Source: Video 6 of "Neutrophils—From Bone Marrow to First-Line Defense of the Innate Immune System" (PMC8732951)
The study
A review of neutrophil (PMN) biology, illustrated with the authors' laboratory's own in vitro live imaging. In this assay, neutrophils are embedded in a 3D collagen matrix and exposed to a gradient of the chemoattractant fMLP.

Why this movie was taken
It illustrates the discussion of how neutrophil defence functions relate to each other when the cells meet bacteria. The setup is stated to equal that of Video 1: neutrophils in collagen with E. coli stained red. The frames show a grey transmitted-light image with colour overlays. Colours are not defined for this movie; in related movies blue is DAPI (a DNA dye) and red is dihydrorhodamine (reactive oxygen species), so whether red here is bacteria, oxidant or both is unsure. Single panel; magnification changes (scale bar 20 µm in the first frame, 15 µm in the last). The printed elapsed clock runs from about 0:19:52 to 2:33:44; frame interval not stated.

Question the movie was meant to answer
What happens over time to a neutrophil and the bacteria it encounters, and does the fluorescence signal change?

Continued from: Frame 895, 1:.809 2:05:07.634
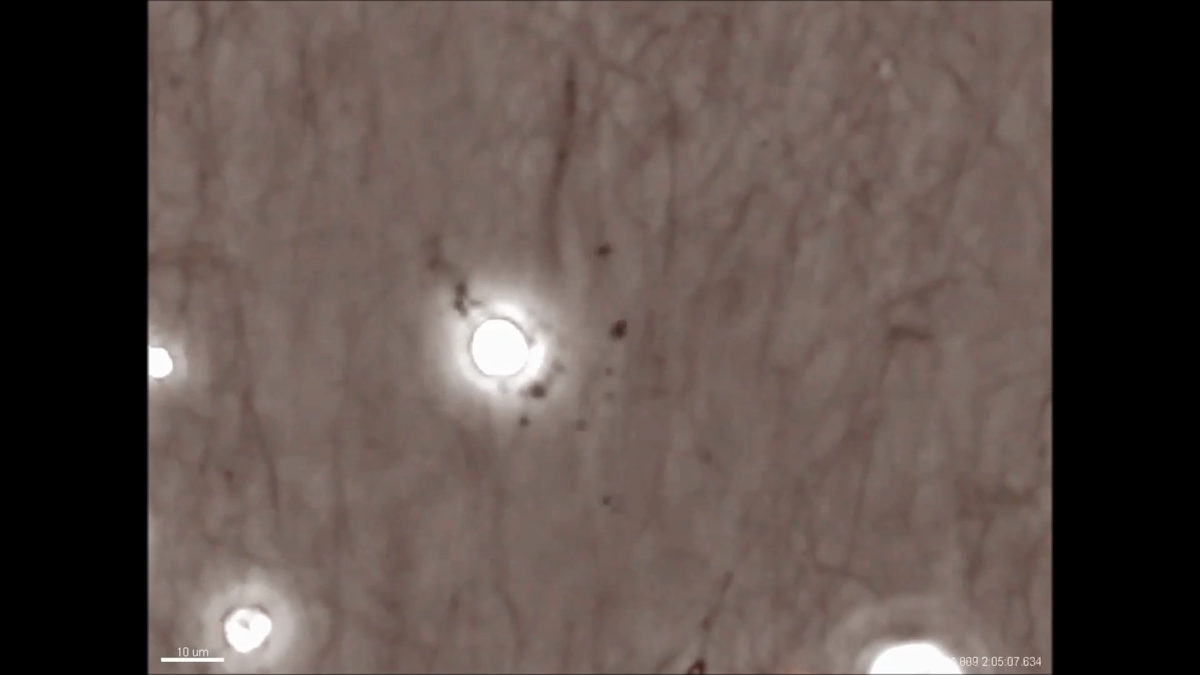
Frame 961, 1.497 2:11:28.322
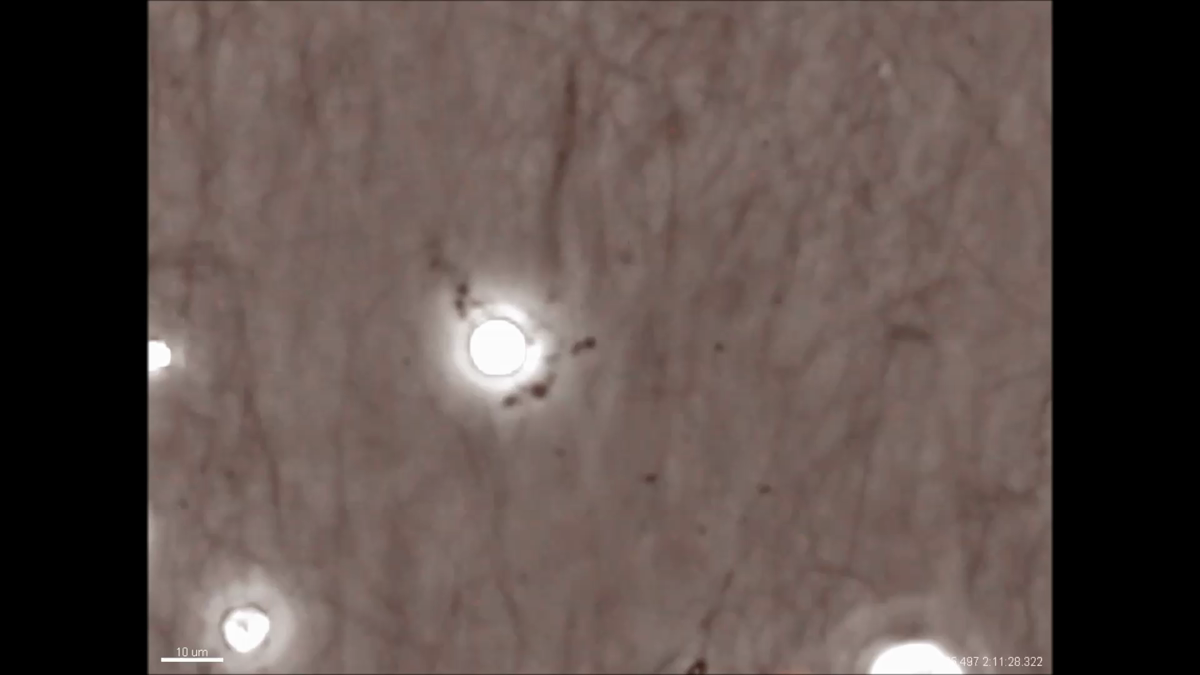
The central neutrophil survives the release in a rounded, immobile state: its 9 µm body stays refractile at 2:11, about 13 minutes after the rim vanished. Dense cytoplasm is therefore still retained, and the first pass places its collapse within the next minute, between 2:11:31 and 2:12:27. A limited breach or surface detachment followed by delayed lysis fits better than immediate rupture. The cell extends no front to recapture the bodies, so its motile cortex is probably disabled.

The bodies behave in two ways. The clusters on opposite flanks of the cell barely move for six minutes, so something holds them: adhesion, retraction fibres, collagen or extruded DNA, which cannot be told apart here. Others wander freely. One turns to show two lobes and ends about 6 µm away, nearer the cell. It could be a dividing *E. coli* or an adherent pair.

The bodies do not clearly multiply or carry red label. A faint stained body does cross the gel nearly 40 µm from the cell at about 2:10:50, so labelled material is still free. The lower-left cell's dark patch does not expand.

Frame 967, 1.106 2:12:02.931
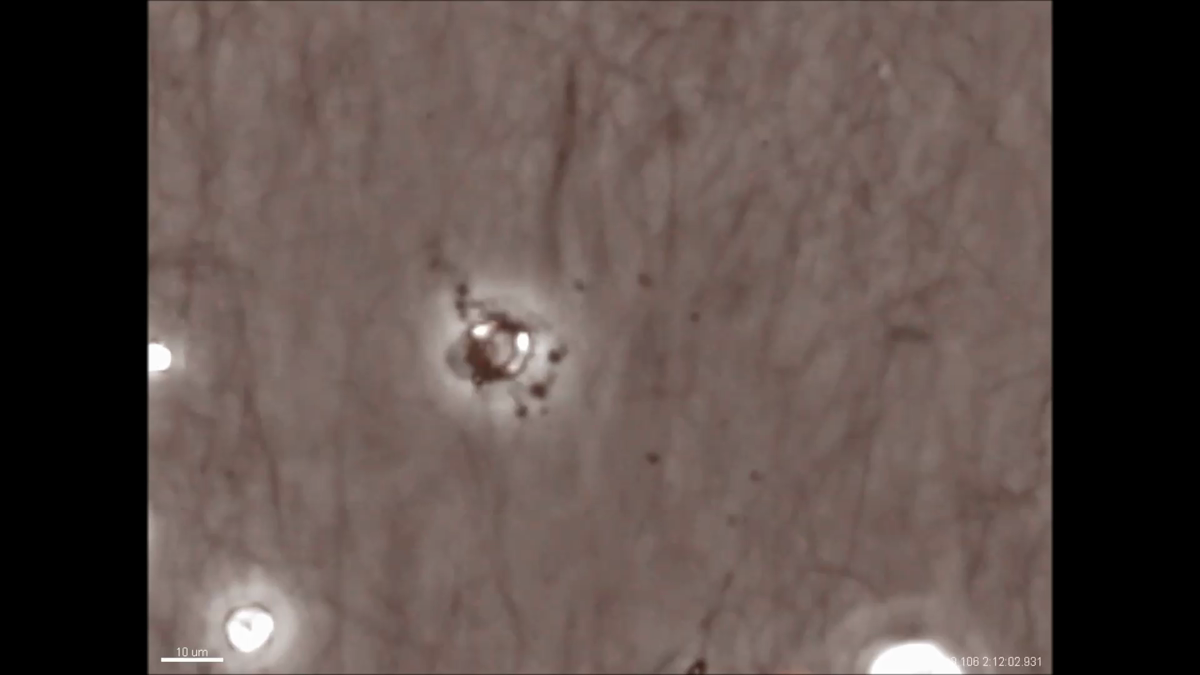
The central neutrophil lyses abruptly. Its refractile sphere, intact at 2:11:28, is by 2:12:03 a dark, granular remnant about 11 µm across, with a pale bleb on one side and a rounded, bright-spotted compartment inside. Loss of refractility this fast, within one camera interval of about 40 seconds, suggests that the plasma membrane became permeable and soluble cytoplasm leaked out, leaving granules, nucleus and perhaps bacteria that the glare had hidden. The inner compartment could be a swollen nucleus or a vacuole; without DNA signal at this moment, NET-type death is neither shown nor excluded.

The first pass brackets the collapse at the same time, confirming that both passes show one recording. The release of bodies thus preceded lysis by roughly 14 minutes.

The flanking clusters largely stay put and are not blown outward, so whatever holds them does not require an intact cell. Free bodies shift only a few micrometres, consistent with Brownian motion. The other neutrophils in view remain refractile, so the failure is local to this cell. No distinct, rod-like red label appears in the remnant.

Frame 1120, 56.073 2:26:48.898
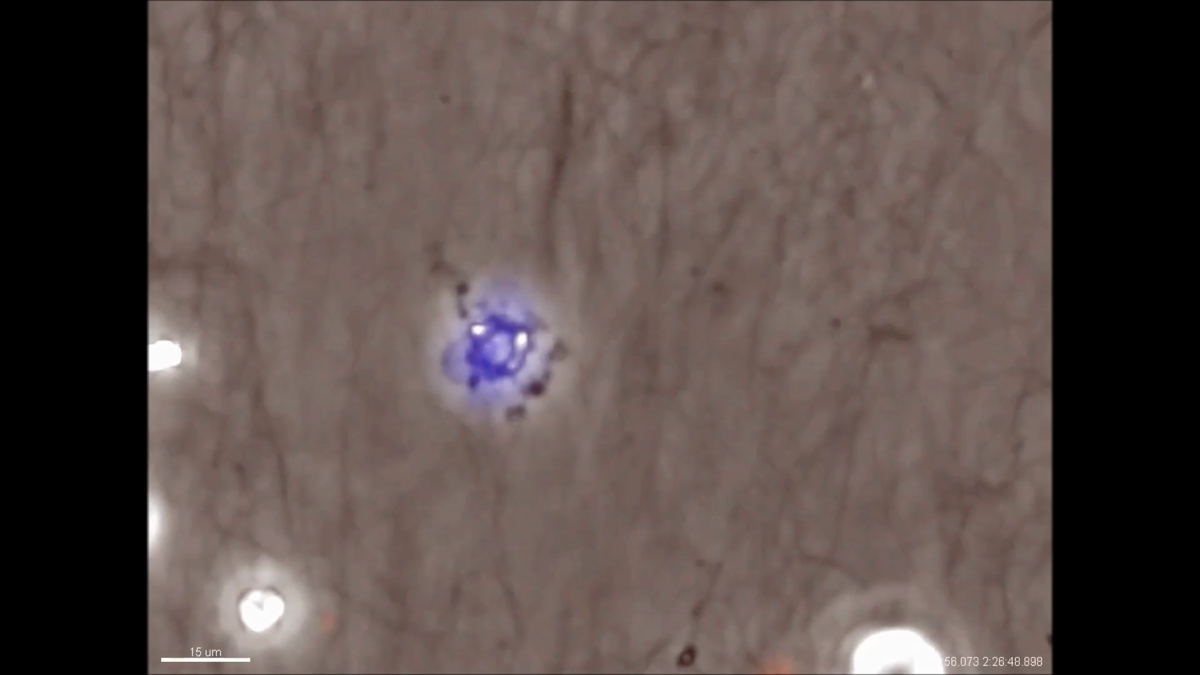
The central neutrophil's DNA has become accessible to a dye, confirming that its membrane failed. The blue signal, probably DAPI as in related movies, is absent at 2:12:03, faintly present over the remnant in the next image at 2:12:38, strong by 2:14, and close to its plateau by about 2:19. DAPI normally enters intact cells poorly, so its appearance within about 40 seconds of the optical collapse fits rapid permeabilisation followed by progressive dye binding to chromatin.

Signal around the inner compartment and in the pale bleb suggests that DNA is no longer confined to discrete nuclear lobes. The 20–25 µm halo could be released chromatin or out-of-focus glow; it stops growing and shows no threads, so a NET is possible but unproven. The flanking bodies stay mostly dark and close to the remnant, giving no clear evidence that DNA holds them; if bacteria, they may have intact envelopes.

Neighbouring neutrophils remain refractile and unstained, so death in this view is still local. Stained bodies, probably *E. coli*, pass through the gel at 2:19 and 2:24, and at 2:26:42 a faint one lies within about 10 µm of the lower-left neutrophil, which does not visibly reach for it.

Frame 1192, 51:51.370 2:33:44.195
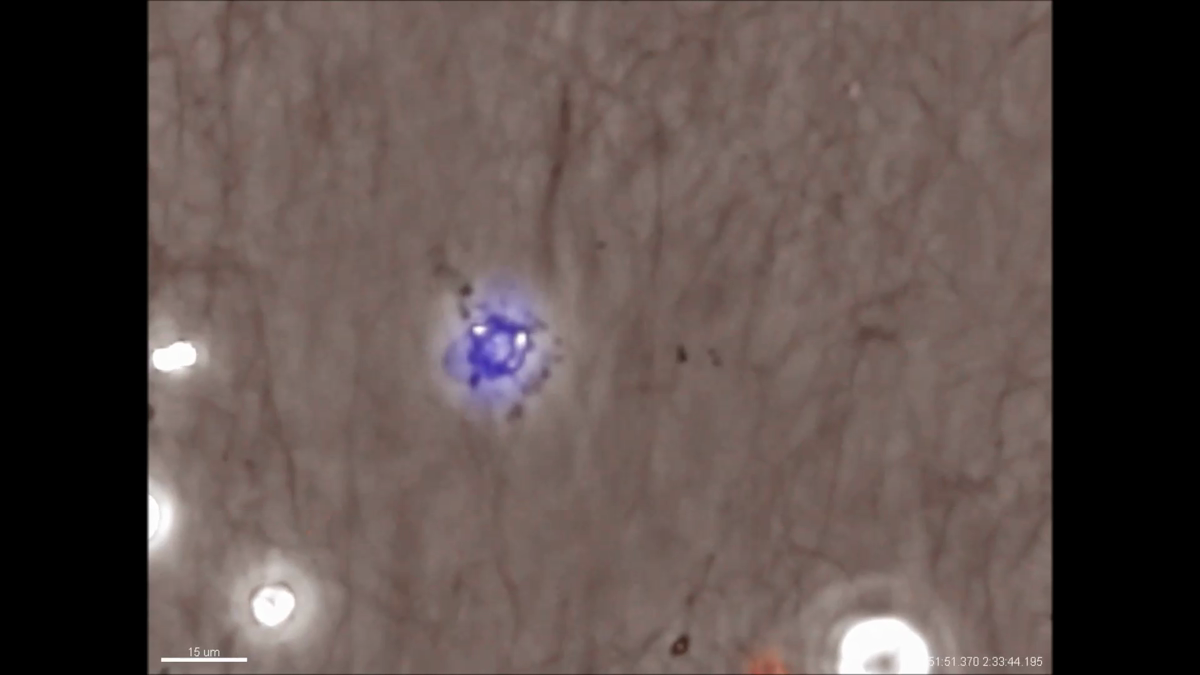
The dead central neutrophil has stopped changing, and its DNA stays where it died. The probable DAPI signal keeps the same bright core, pale bleb and halo until 2:33, about 20 minutes after lysis. Accessible chromatin is probably already saturated with dye. A halo that neither expands nor sends out strands gives no support for an actively spreading NET, though compact chromatin release remains possible.

The remnant does not hold all its flanking bodies. Between 2:26:48 and 2:27:16 the largest dark body on one flank disappears from it, leaving smaller ones behind. From 2:29, one or two similar bodies wander nearby, and two end about 33–38 µm from the remnant's centre. These could include the detached body, perhaps *E. coli* freed from a weak attachment, but continuity is not certain. Anchorage to the remnant is therefore partial and reversible.

The neighbouring neutrophils remain refractile and unstained, and none visibly approaches the remnant or the free bodies. A faint stained body crosses the gel at about 2:30:30, and a stained patch near the large cell persists uncleared. In this view, death remains confined to one cell.

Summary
Neutrophils entering tissue polarise, crawl, engulf bacteria and kill them with granule enzymes and oxidants; some die by lysis or release chromatin as NETs. The recording plays twice, first mainly in grey, then with fluorescence. One neutrophil crawled about 50 µm to a red-stained patch, overlapped it in projection at 0:16, left without visibly taking it up, arrested about 70 µm away and by about 0:52 had a dark, remodelling rim. Between 1:57:10 and 1:58:33 the rim vanished as a dozen or so dark bodies, probably *E. coli*, appeared around the cell. The rounded cell stayed refractile until 2:11:28, then collapsed by 2:12:03, indicating membrane failure. A probable DAPI signal appeared by 2:12:38, neared its plateau by about 2:19 and then held to 2:33:44 without spreading; the grey pass still shows it at 2:47. There, a second neutrophil at the left edge repeats the sequence: arrest, dark outline, dark bodies beneath it from about 2:14, rounding by 2:30 and lysis by 2:48:53. A neighbour forms a large clear-to-dark compartment from about 2:25. Most other neutrophils stayed refractile, and none visibly cleared a bacterium.

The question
The movie answers partly. It clearly shows a neutrophil migrate, contact or pass a stained target, arrest and die: rimmed at 1:35:14, rounded with surrounding bodies at 2:11:28, collapsed by 2:12:03. Fluorescence does change: the DNA signal, absent at 2:12:03, is faint by 2:12:38, strong by 2:14 and persists at 2:33:44, so chromatin became accessible after lysis. A NET is possible but unproven. The fate of the bacteria is less clear. Red-stained bodies stay outside neutrophils, and the patch persists, but the bodies around the dying cell lack clear red label. Engulfment, killing and bacterial escape are therefore not demonstrated, and no oxidant rise is visible inside a neutrophil.

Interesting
First, the central neutrophil released or shed bodies about 14 minutes before it lysed, and the left-edge cell showed the same order. This could mean bacterial escape through a limited breach, or retraction from surface bacteria. I am confident of the order, not the cause. GFP *E. coli* with a membrane dye and an impermeant DNA dye, imaged in 3D, would separate them.

Second, some bodies remained beside the cell through lysis, while others wandered or later left. Retraction fibres, collagen or extruded DNA could hold them; which one is a guess. DNase, or labels for membrane, collagen and DNA, would test this.

Third, neighbouring neutrophils did not visibly approach the remnant, although in other settings neutrophil death can trigger swarming. The fMLP gradient might override or desensitise LTB4 signalling, or those cells might be inactive. Confidence is moderate for the missing approach in this small field and low for the reason. Wider fields, calcium reporters and added LTB4, with and without fMLP, would help.

